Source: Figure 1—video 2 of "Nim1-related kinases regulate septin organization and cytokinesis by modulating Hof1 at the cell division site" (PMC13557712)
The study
The authors compare four kinases that associate with septins at the mother-bud neck of Saccharomyces cerevisiae (Elm1, Gin4, Hsl1, Kcc4), and test what each does in septin organization and cytokinesis, using live imaging of deletion strains.

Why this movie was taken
It is part of the basic comparison of the single deletions. Five panels, left to right as labelled: wildtype, Δelm1, Δgin4, Δhsl1, Δkcc4. Magenta is Cdc3-mCherry, a core septin; green is GFP-Tub1, which marks microtubules, including the spindle, and is used to follow the cell cycle. The printed clock runs from 0 to 118 min, about 2 min per distinct frame. The panels do not all last equally long: three are black in the last frame, probably because those clips have ended. According to the methods for the matching figure, images are deconvolved maximum projections of three widefield planes. Scale bar 5 µm.

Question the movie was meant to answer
Does losing any one of these kinases change where the septin Cdc3 is found, or how its structure changes over time, compared with wild type?

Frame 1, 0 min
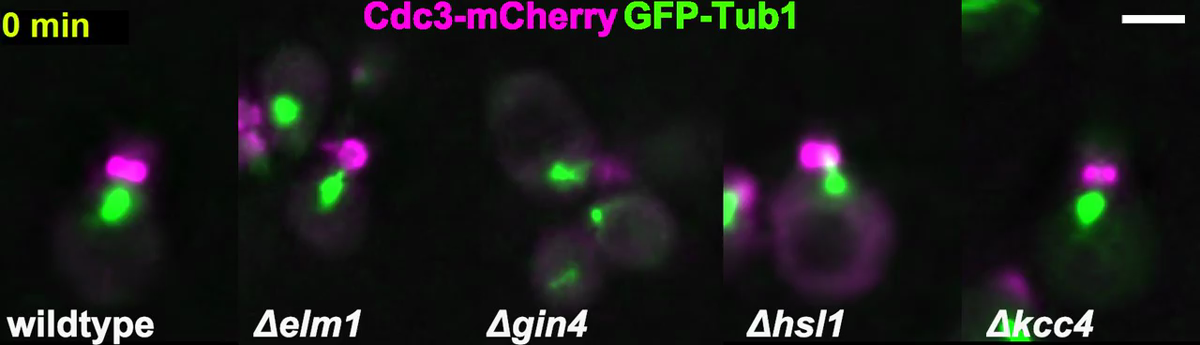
Budding yeast builds a septin scaffold where the bud joins its mother. Septin rods, including Cdc3, polymerize under the plasma membrane into a ring that matures into an hourglass-shaped collar. In other work, this collar anchors neck proteins and limits diffusion between mother and bud, then rearranges into a double ring flanking the cytokinetic machinery as mitotic exit begins. Elm1, Gin4, Hsl1 and Kcc4 all associate with septins at the neck, and removing them one at a time asks which are needed to place, stabilize or remodel the scaffold. GFP-Tub1 supplies the clock, because the spindle elongates through the neck at anaphase and then disassembles.

The wild-type cell appears early in budding: Cdc3 forms a compact bar across the neck, and tubulin is a short, compact body just on the mother side, so anaphase has not begun. Δkcc4 looks similar, with Cdc3 as two neck spots, probably the edges of a ring seen side-on. In Δhsl1, Cdc3 is also strong at the neck, and microtubules reach from the tubulin body into it, probably astral ones. Δelm1 has a ring with a small lateral extension, perhaps from tilt or misorganization. Δgin4 shows only faint, diffuse Cdc3 near a short tubulin structure, suggesting weak or early assembly; one frame cannot distinguish these.

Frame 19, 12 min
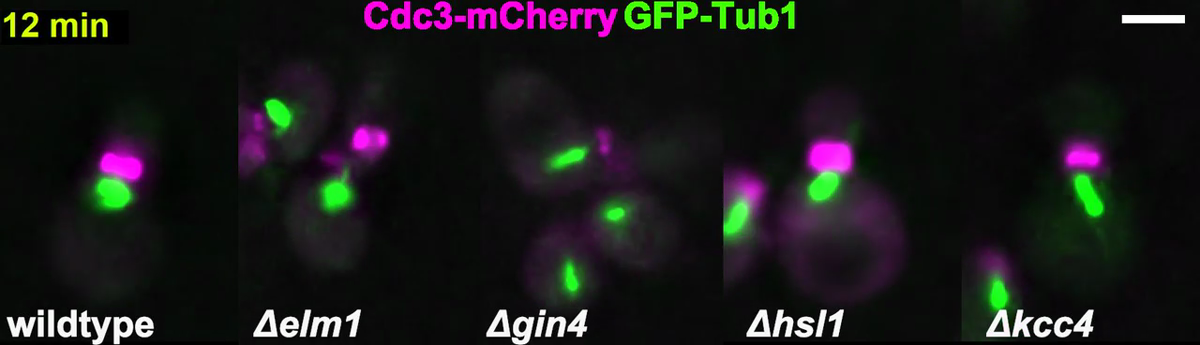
All five strains remain before anaphase: no spindle has elongated through a neck. In Δkcc4 the tubulin body resolves into a short bar that swings and then points toward the neck, consistent with a preanaphase spindle, probably being oriented by astral microtubules. Wild-type and Δkcc4 septins hold a stable bar at the neck, so flicker between one bar and two spots is probably viewing angle.

Δhsl1 cells thicken Cdc3 along the mother-bud axis, suggesting ring-to-collar maturation without Hsl1, while a thin microtubule reaches into the bud.

Δelm1 differs most. Its bright Cdc3 structure moves gradually away from the mother's tubulin, leaving a faint patch between them. The lateral extension noted earlier may therefore be septin left at the neck while most Cdc3 travels with the growing bud, as other work on Δelm1 would predict; tilt alone explains this less well.

In Δgin4, Cdc3 sharpens into a narrow but weak structure near the spindle's end, so septins do localize, though sparsely.

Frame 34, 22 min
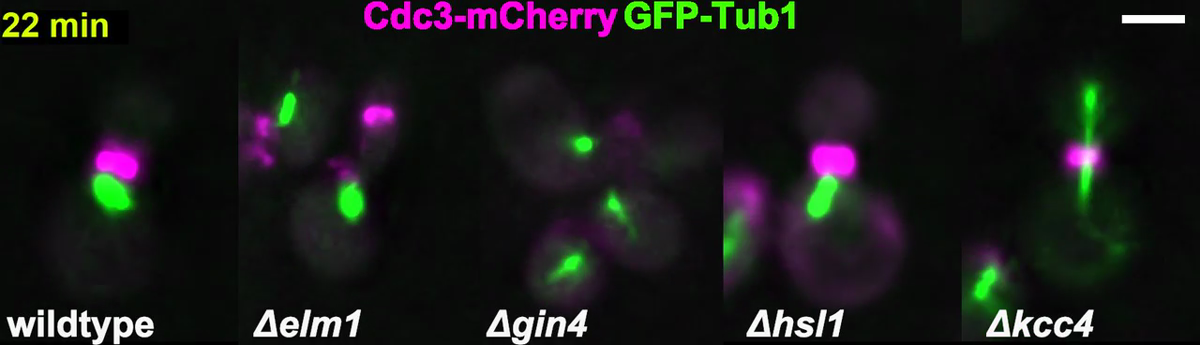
The Δkcc4 cell enters anaphase while its septins stay in place. Its spindle starts to lengthen in the mother at 14-16 min and spans the neck by 18 min, probably driven by midzone microtubules sliding apart and astral pulling. Cdc3 remains a compact band around the spindle, so Kcc4 is not needed to hold septins at the neck through this step. No double ring has resolved yet.

Wild type and Δhsl1 remain preanaphase with strong neck collars. The Δhsl1 spindle swings but stays beside the neck, as if still being oriented.

In Δelm1, the main Cdc3 structure moves further into the bud, leaving a faint patch near the mother's spindle. This strengthens the case for septins detaching from the neck.

Δgin4 septins also leave their first site. The narrow Cdc3 bar beside the mother opens into a looser, hollow structure at 16 min, then shifts outward by about 2.7 µm by 22 min while its peak brightness roughly halves, probably carried off by the growing bud. The mother's tubulin bar shortens to a persistent dot, either a preanaphase spindle seen nearly end-on or a pole with cytoplasmic microtubules.

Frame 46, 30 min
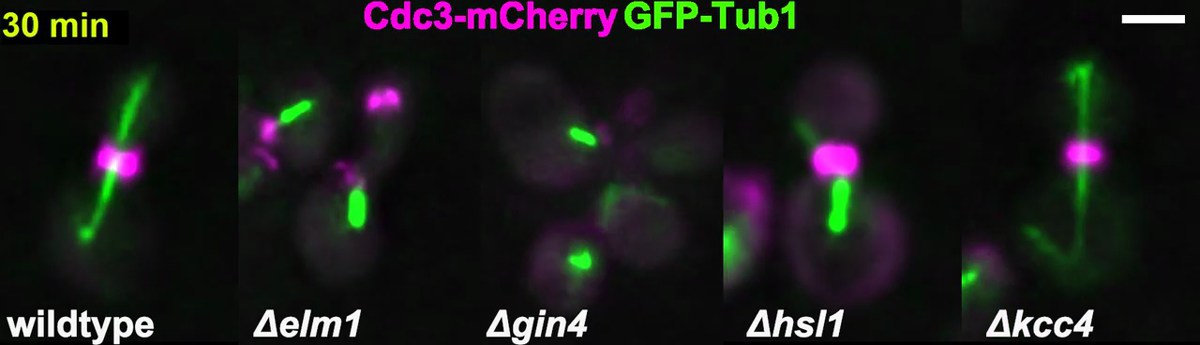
The wild-type cell enters anaphase with its septins still at the neck. Its spindle lies crosswise against the collar at 24 min, turns along the mother-bud axis by 26 min, and spans the neck by 28 min; it then thins as it lengthens, as expected for midzone sliding. Cdc3 shows no clear double ring, so neck passage alone does not visibly split the collar. Δkcc4 behaves alike: Cdc3 is still one band more than 10 min after its spindle crossed, with curved, probably astral, microtubules near the mother cortex.

Δhsl1 remains preanaphase although its spindle now points at the neck and a microtubule extends into the bud. A cell-cycle delay is possible, but the cells are not synchronized.

In Δelm1, the short spindle also aligns. Most Cdc3 is still in the bud, but the weak neck patch condenses and brightens slightly.

In Δgin4, the displaced Cdc3 keeps moving outward and fading, with a mother microtubule reaching it at 24 min. From 28 min a separate small Cdc3 focus appears at the neck beside the spindle, so this cell, like Δelm1, now holds a bud pool and a neck pool. The tubulin dot becomes a short bar again, favouring an intact spindle that had been seen nearly end-on.

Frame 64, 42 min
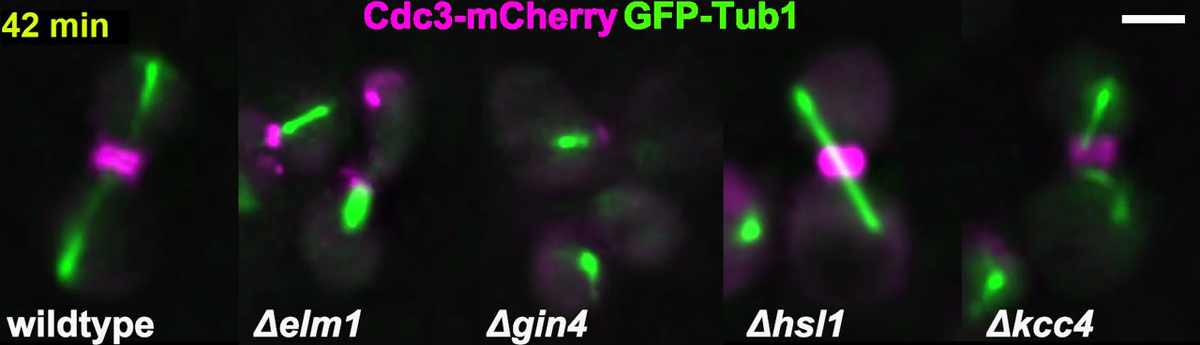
Wild-type and Δkcc4 cells leave mitosis, and their septins now remodel. In Δkcc4, Cdc3 dims and broadens along the neck at 34 min while the spindle still spans it; by 36 min the spindle has broken at its middle, leaving microtubules around each pole that reach back toward the neck by 42 min. Wild type follows: at 40-42 min its collar resolves into two parallel bands as the spindle thins and parts near the neck. This fits the collar-to-double-ring transition, probably triggered by mitotic exit, with some septin subunits lost. Kcc4 is therefore not needed for this timing, although its two bands are less clear.

Δhsl1 enters anaphase: the spindle lengthens from about 38 min and crosses the neck by 40 min through an intact, thick collar.

Δelm1 and Δgin4 remain preanaphase while their septins shift back toward the neck. In Δelm1, bud septins condense from two spots toward one, with a faint arc at the bud tip, and the neck patch keeps brightening. In Δgin4, the displaced bud Cdc3 fades almost completely, while the small neck focus beside the spindle roughly doubles in brightness. Whether bud septins return or new ones assemble is not shown.

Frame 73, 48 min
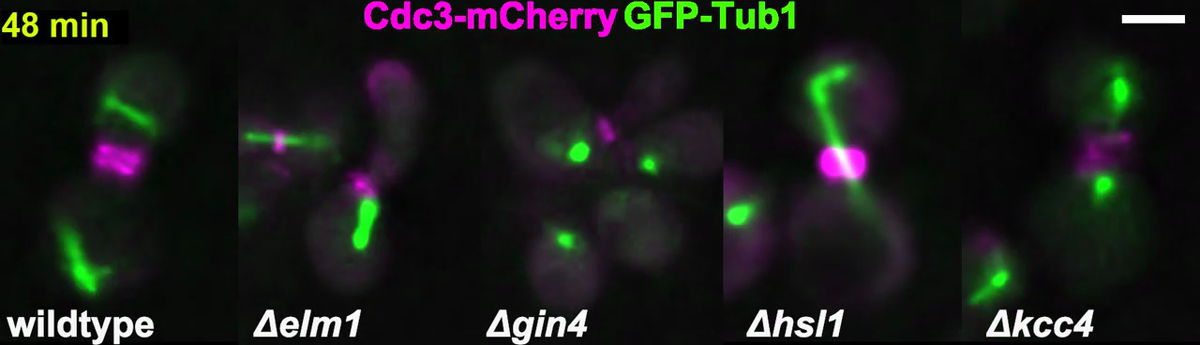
Wild type and Δkcc4 finish taking their spindles apart, and their tubulin rebuilds into separate microtubule arrays around each pole. In wild type, the bridge through the neck is gone by 46 min and astral microtubules swing in mother and bud, while Cdc3 holds its double ring. In Δkcc4, the mother's tubulin focus settles beside the neck, perhaps drawn there by cytoplasmic microtubules; Cdc3 dims further and loses its order, the bud-side band tilting away from a faint mother-side patch by 46-48 min.

Δhsl1 stays in anaphase: its spindle remains continuous through a thick, unsplit collar, while microtubules bend along the bud cortex. This fits remodelling following mitotic exit rather than neck passage.

In the central Δelm1 cell, the compact bud septins disperse into a cap at the tip, while neck Cdc3 is clearly stronger. Its spindle remains in the mother. A neighbouring Δelm1 cell elongates its spindle through a small Cdc3 focus, so misplacement is not total in every cell.

In Δgin4, the neck focus lengthens into a narrow bar and brightens, as the bud beyond it, now visible in outline, holds only faint Cdc3. The spindle is still short. The tubulin dot that appears beside it belongs to a neighbouring cell.

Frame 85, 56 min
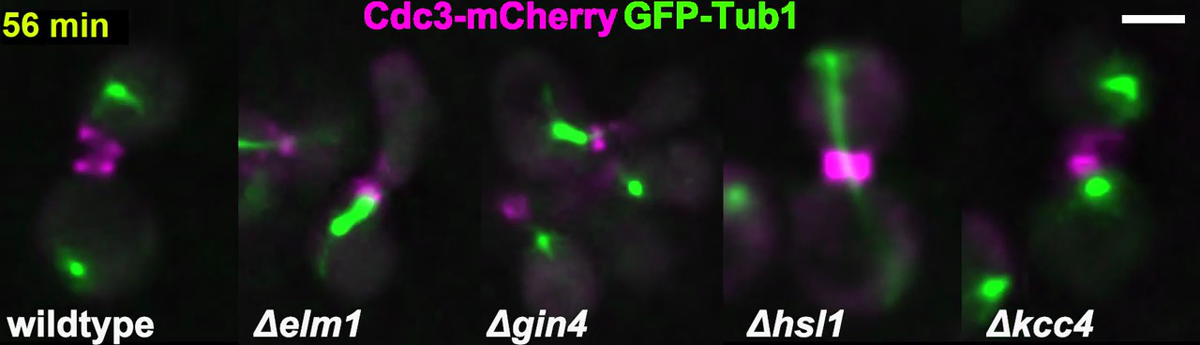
Wild-type septins complete their split. The double ring holds until 54 min, and by 56 min its halves lie farther apart and slightly skewed while tubulin has shrunk to a polar focus in each cell, probably after cytokinesis.

In Δkcc4, Cdc3 gathers into a compact patch on the mother side of the neck as the bud-side band fades. Mother microtubules reach toward it. This may be new septin assembly beside the old neck, as in axial budding, or uneven dismantling of the old rings.

Δhsl1 still has a continuous anaphase spindle and an unsplit collar, again fitting remodelling after mitotic exit.

In Δelm1, the bud-tip cap disperses while neck Cdc3 brightens, so the neck regains septins as the spindle presses against it. The spindle has not visibly crossed.

Δgin4 restores its neck septins in the same period. Neck Cdc3 brightens by about half from 48 min into a compact bar, at times two-lobed like a small ring seen side-on, and the lengthening spindle points at it. A new Cdc3 patch appears near a neighbouring cell's tubulin focus from 52 min, probably a new bud site, suggesting septin recruitment can start without Gin4.

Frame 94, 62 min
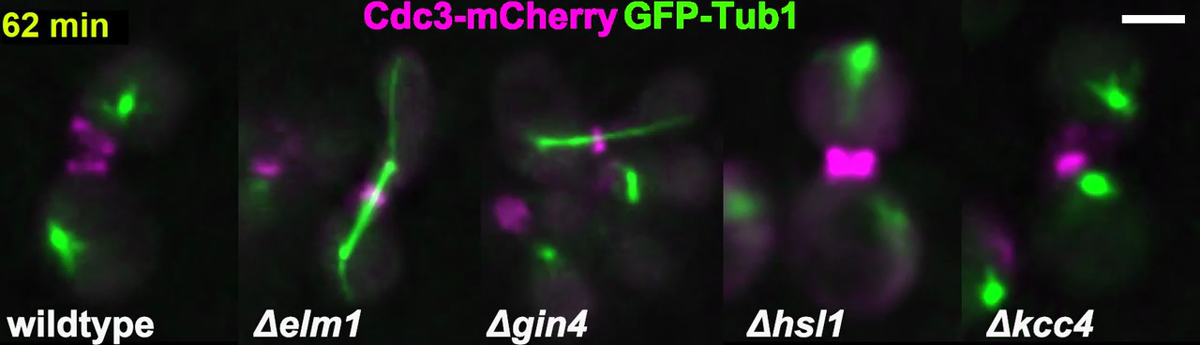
Δelm1 and Δgin4 finally enter anaphase, and both spindles pass through Cdc3 at the neck. In Δelm1, the spindle lengthens within the mother until 60 min and crosses by 62 min, with a thinner, probably astral, microtubule reaching into the elongated bud. Its recovered neck septins hold a compact focus, so the earlier bud mislocalization did not prevent later neck assembly or spindle passage. In Δgin4, the bar at the neck extends far into the bud within about 4 min, confirming that it was a preanaphase spindle. It passes through a small, compact Cdc3 structure that is now about five times brighter than when it appeared at 28 min, so this cell too refilled its neck before anaphase.

Δhsl1 disassembles its spindle: the link through the neck is lost by 60 min, leaving polar and cortical microtubules. Its bright collar remains unsplit at 62 min, whereas wild type split as its spindle parted. Remodelling may lag here, although intense signal could hide a narrow gap.

Wild type keeps separated septin halves. In Δkcc4, the old bud-side band fades further while the mother-side patch persists and microtubules repeatedly contact it, favouring a new bud site, though no bud is visible.

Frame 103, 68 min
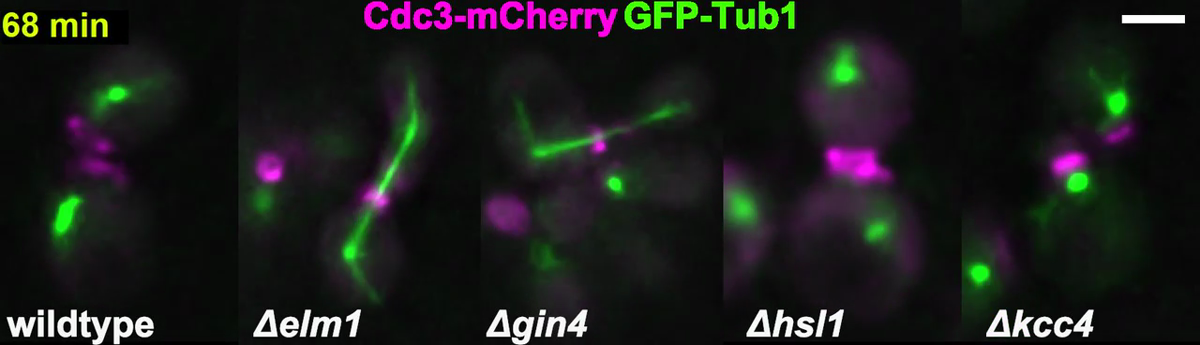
Δhsl1 septins now begin to remodel. By 64 min, after the spindle has come apart, the solid collar resolves into four corner spots around a dimmer middle, as expected for two rings seen side-on. At 66-68 min the mother-side half skews and extends sideways beyond the bud-side half, probably as the two rings start to tilt apart. Splitting is thus possible without Hsl1, although it becomes clear only minutes after spindle breakdown; the intense signal may exaggerate that lag.

In Δkcc4, a second compact Cdc3 patch emerges in the daughter by 68 min, after its microtubules reach toward that site at 66 min. With the persistent mother patch, this favours new bud-site assembly in each cell over uneven dismantling.

Δelm1 continues anaphase: its spindle lengthens well into the bud while Cdc3 stays at the neck. A neighbour's septins brighten into a small ring, so ring formation can occur without Elm1.

Δgin4 keeps its long spindle through a small, compact Cdc3 structure at the neck. The neighbouring Δgin4 cell's new Cdc3 patch enlarges into a rounded body rather than staying a narrow ring, perhaps following an emerging bud. Wild-type septins remain separated and skewed.

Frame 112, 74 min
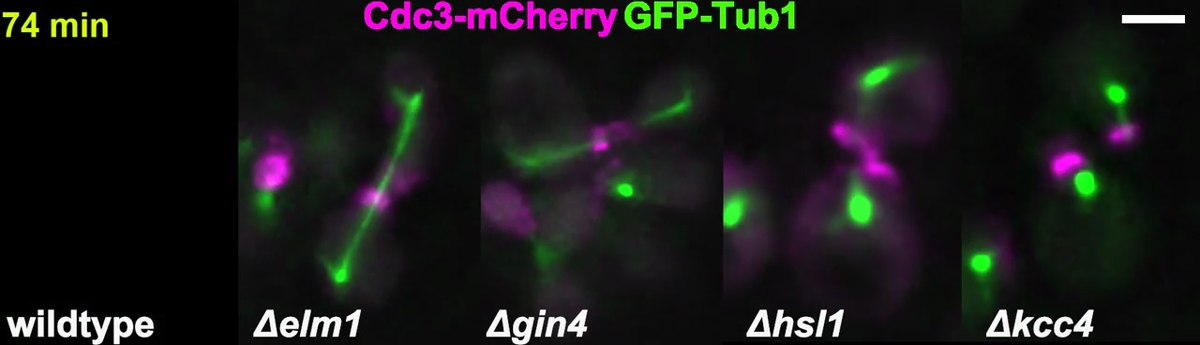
Δgin4 now exits mitosis, while Δhsl1 finishes separating its septins. In Δgin4, the long spindle stays continuous but thins through 72 min; by 74 min it has parted on the bud side of the neck, leaving tubulin around each pole. The compact neck Cdc3 meanwhile weakens and spreads into several spots at and beside the neck, suggesting remodelling, but no orderly double ring is clear. The structure is so small that two closely spaced rings might not be resolved.

Its Δgin4 neighbour lets septins spread as its bud probably grows: Cdc3 widens into an oval outline that gets dimmer as it enlarges, with no bright ring left at its base.

In Δhsl1, the bright collar skews and draws out into two offset bands by 74 min, much like the late wild-type arrangement and probably as mother and daughter separate. Tubulin refocuses at each pole, with the mother's microtubules pointing toward the neck.

Δelm1 remains in anaphase, with Cdc3 unsplit; its neighbour's septin ring brightens and enlarges. Δkcc4 keeps both patches. The wild-type clip ends after 72 min, with septin halves still present.

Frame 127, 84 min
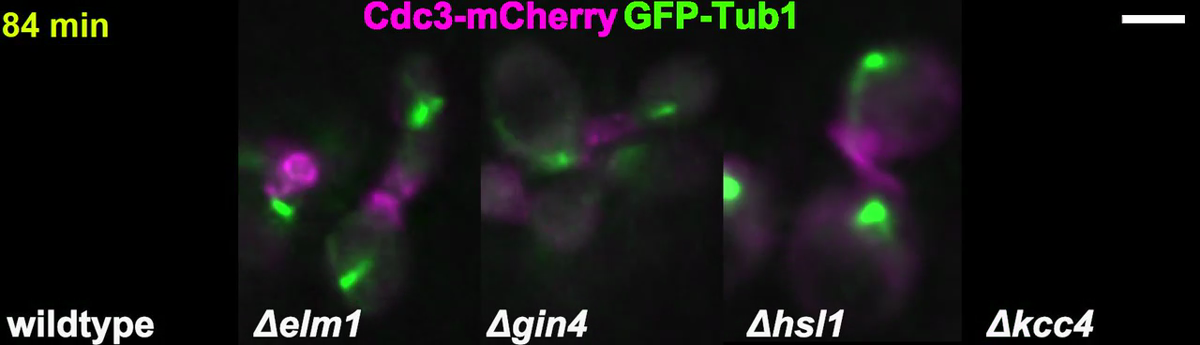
Δelm1 now exits mitosis, and its neck septins remodel as they did in wild type, but unevenly. The spindle stays continuous through 76 min, weakens near the neck at 78 min and has parted by 80 min, leaving tubulin around each pole. Cdc3 then extends from one compact focus into a bright mother-side band and a weaker bud-side one, still unequal at 84 min. Elm1 is thus not required for all late remodelling, though symmetry seems poorer.

The neighbouring Δelm1 cell opens a hollow Cdc3 ring, with a smaller arc nearer its tubulin. This resembles the central cell's first frame and may be septins again moving off the neck into a young bud.

In Δgin4, tubulin draws back toward each pole and neck Cdc3 fades into a diffuse patch stretched along the neck, with no ordered double ring. Its neighbour's spread Cdc3 fades over the probable bud, although that cell's tubulin also blurs, so focal drift may contribute. Δhsl1 halves blur into a slanted band at 84 min, perhaps through tilt or disassembly. Δkcc4 keeps both putative bud-site patches until its clip ends after 82 min; no bud emerges.

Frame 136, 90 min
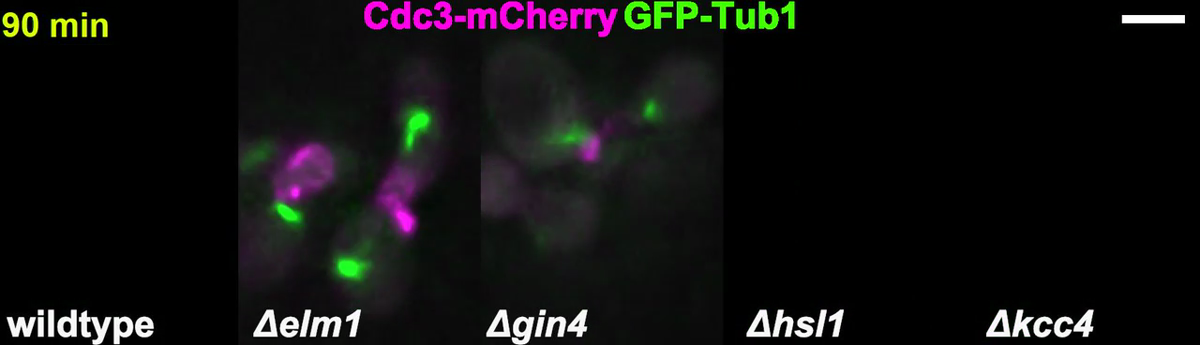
The three remaining mutants now start reassembling septins beside their old necks, much as Δkcc4 did. In Δhsl1, Cdc3 gathers by 86 min into an intense patch in one separated cell, probably the daughter, while the old slanted band fades; the 84 min blur was therefore probably disassembly. This is probably a new bud site, although its clip ends after 88 min with no bud.

In Δelm1, mother-side Cdc3 condenses from 88 min into a bright lateral patch while a broad, weaker bud-side structure persists. The unequal bands may thus partly reflect early reassembly rather than poor splitting. Its neighbour's ring expands into an outline of the growing bud, leaving small foci near the tubulin, which strengthens the case for septins spreading off the neck.

In Δgin4, mother microtubules converge on the neck from 86 min, and Cdc3 concentrates there into a compact patch by 90 min as bud-side signal fades. Septin recruitment thus seems possible without Gin4, as in the neighbour at 52 min; in that cell and in this cell's first bud, what failed was keeping the septins together.

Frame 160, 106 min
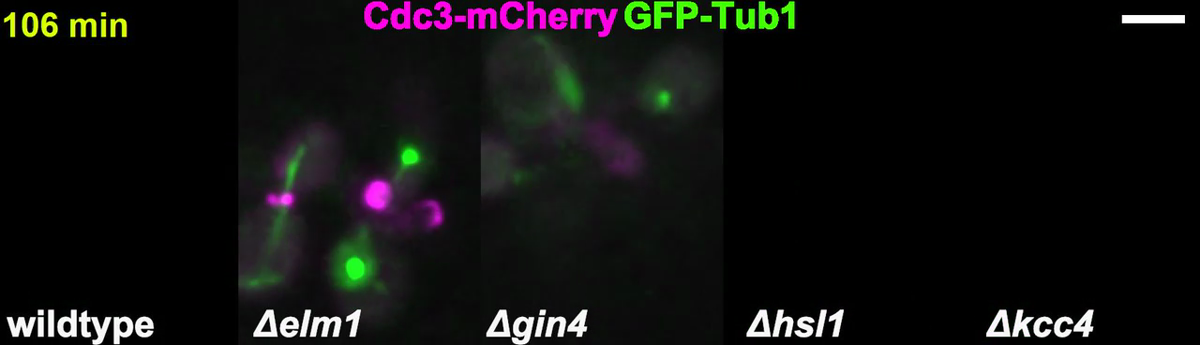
Δelm1 and Δgin4 fail to keep their newly assembled septins compact, although initial assembly succeeds. In the central Δelm1 cell, the mother's patch becomes lobed by 100-102 min, and by 106 min most Cdc3 is an arc displaced outward with only weak signal behind it. This is probably a new bud carrying septins toward its tip, repeating the defect seen early in the movie. Its daughter gathers the broad bud-side Cdc3 into a compact disc from 94-98 min, a likely bud site contacted by microtubules.

The neighbouring Δelm1 cell shows the later recovery: bud-cortex Cdc3 fades while two neck spots strengthen. Its spindle lengthens in the mother from 98 min, reaches through the spots at 102 min and extends into the bud by 104 min. Recovery before anaphase thus occurs in both cells, probably through an Elm1-independent pathway.

In Δgin4, the compact patch rounds up and stays bright to about 98 min, then broadens, dims and extends away from the old neck by 106 min, repeating what its first bud did. Gin4 therefore seems important for retaining septins as the probable bud emerges, more than for recruiting them. No wild-type cell reaches this stage in its clip, so the comparison rests on the earlier collars.

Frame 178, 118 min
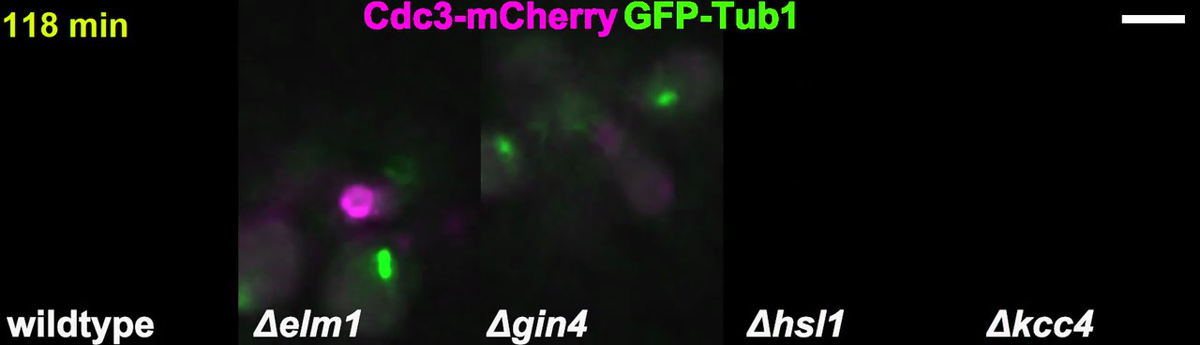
Δelm1 and Δgin4 both let septins spread away from the base of the new bud. In the Δelm1 mother, the displaced Cdc3 arc moves outward and fades, leaving faint spots near the mother, while the round tubulin focus moves toward the neck and becomes a short, two-lobed bar by 118 min, probably a preanaphase spindle. The daughter's compact Cdc3 disc opens into a bright, hollow ring by 116-118 min, so initial ring assembly does not need Elm1; whether it stays at the neck is not seen. The neighbour's spindle and neck Cdc3 fade together from 110 min, so focal drift may explain this and mitotic exit cannot be claimed.

In Δgin4, weak Cdc3 outlines an elongating bud, confirming budding, with a small patch retained at its base from about 114 min. This is the second bud of this cell to lose its septins outward, and again a small neck pool remains or re-forms, so retention is impaired rather than abolished.

In these few cells, losing Elm1 or Gin4 disturbs septin localization far more than losing Hsl1 or Kcc4, judged on the first collars; the Δhsl1 and Δkcc4 clips ended before their next buds emerged.

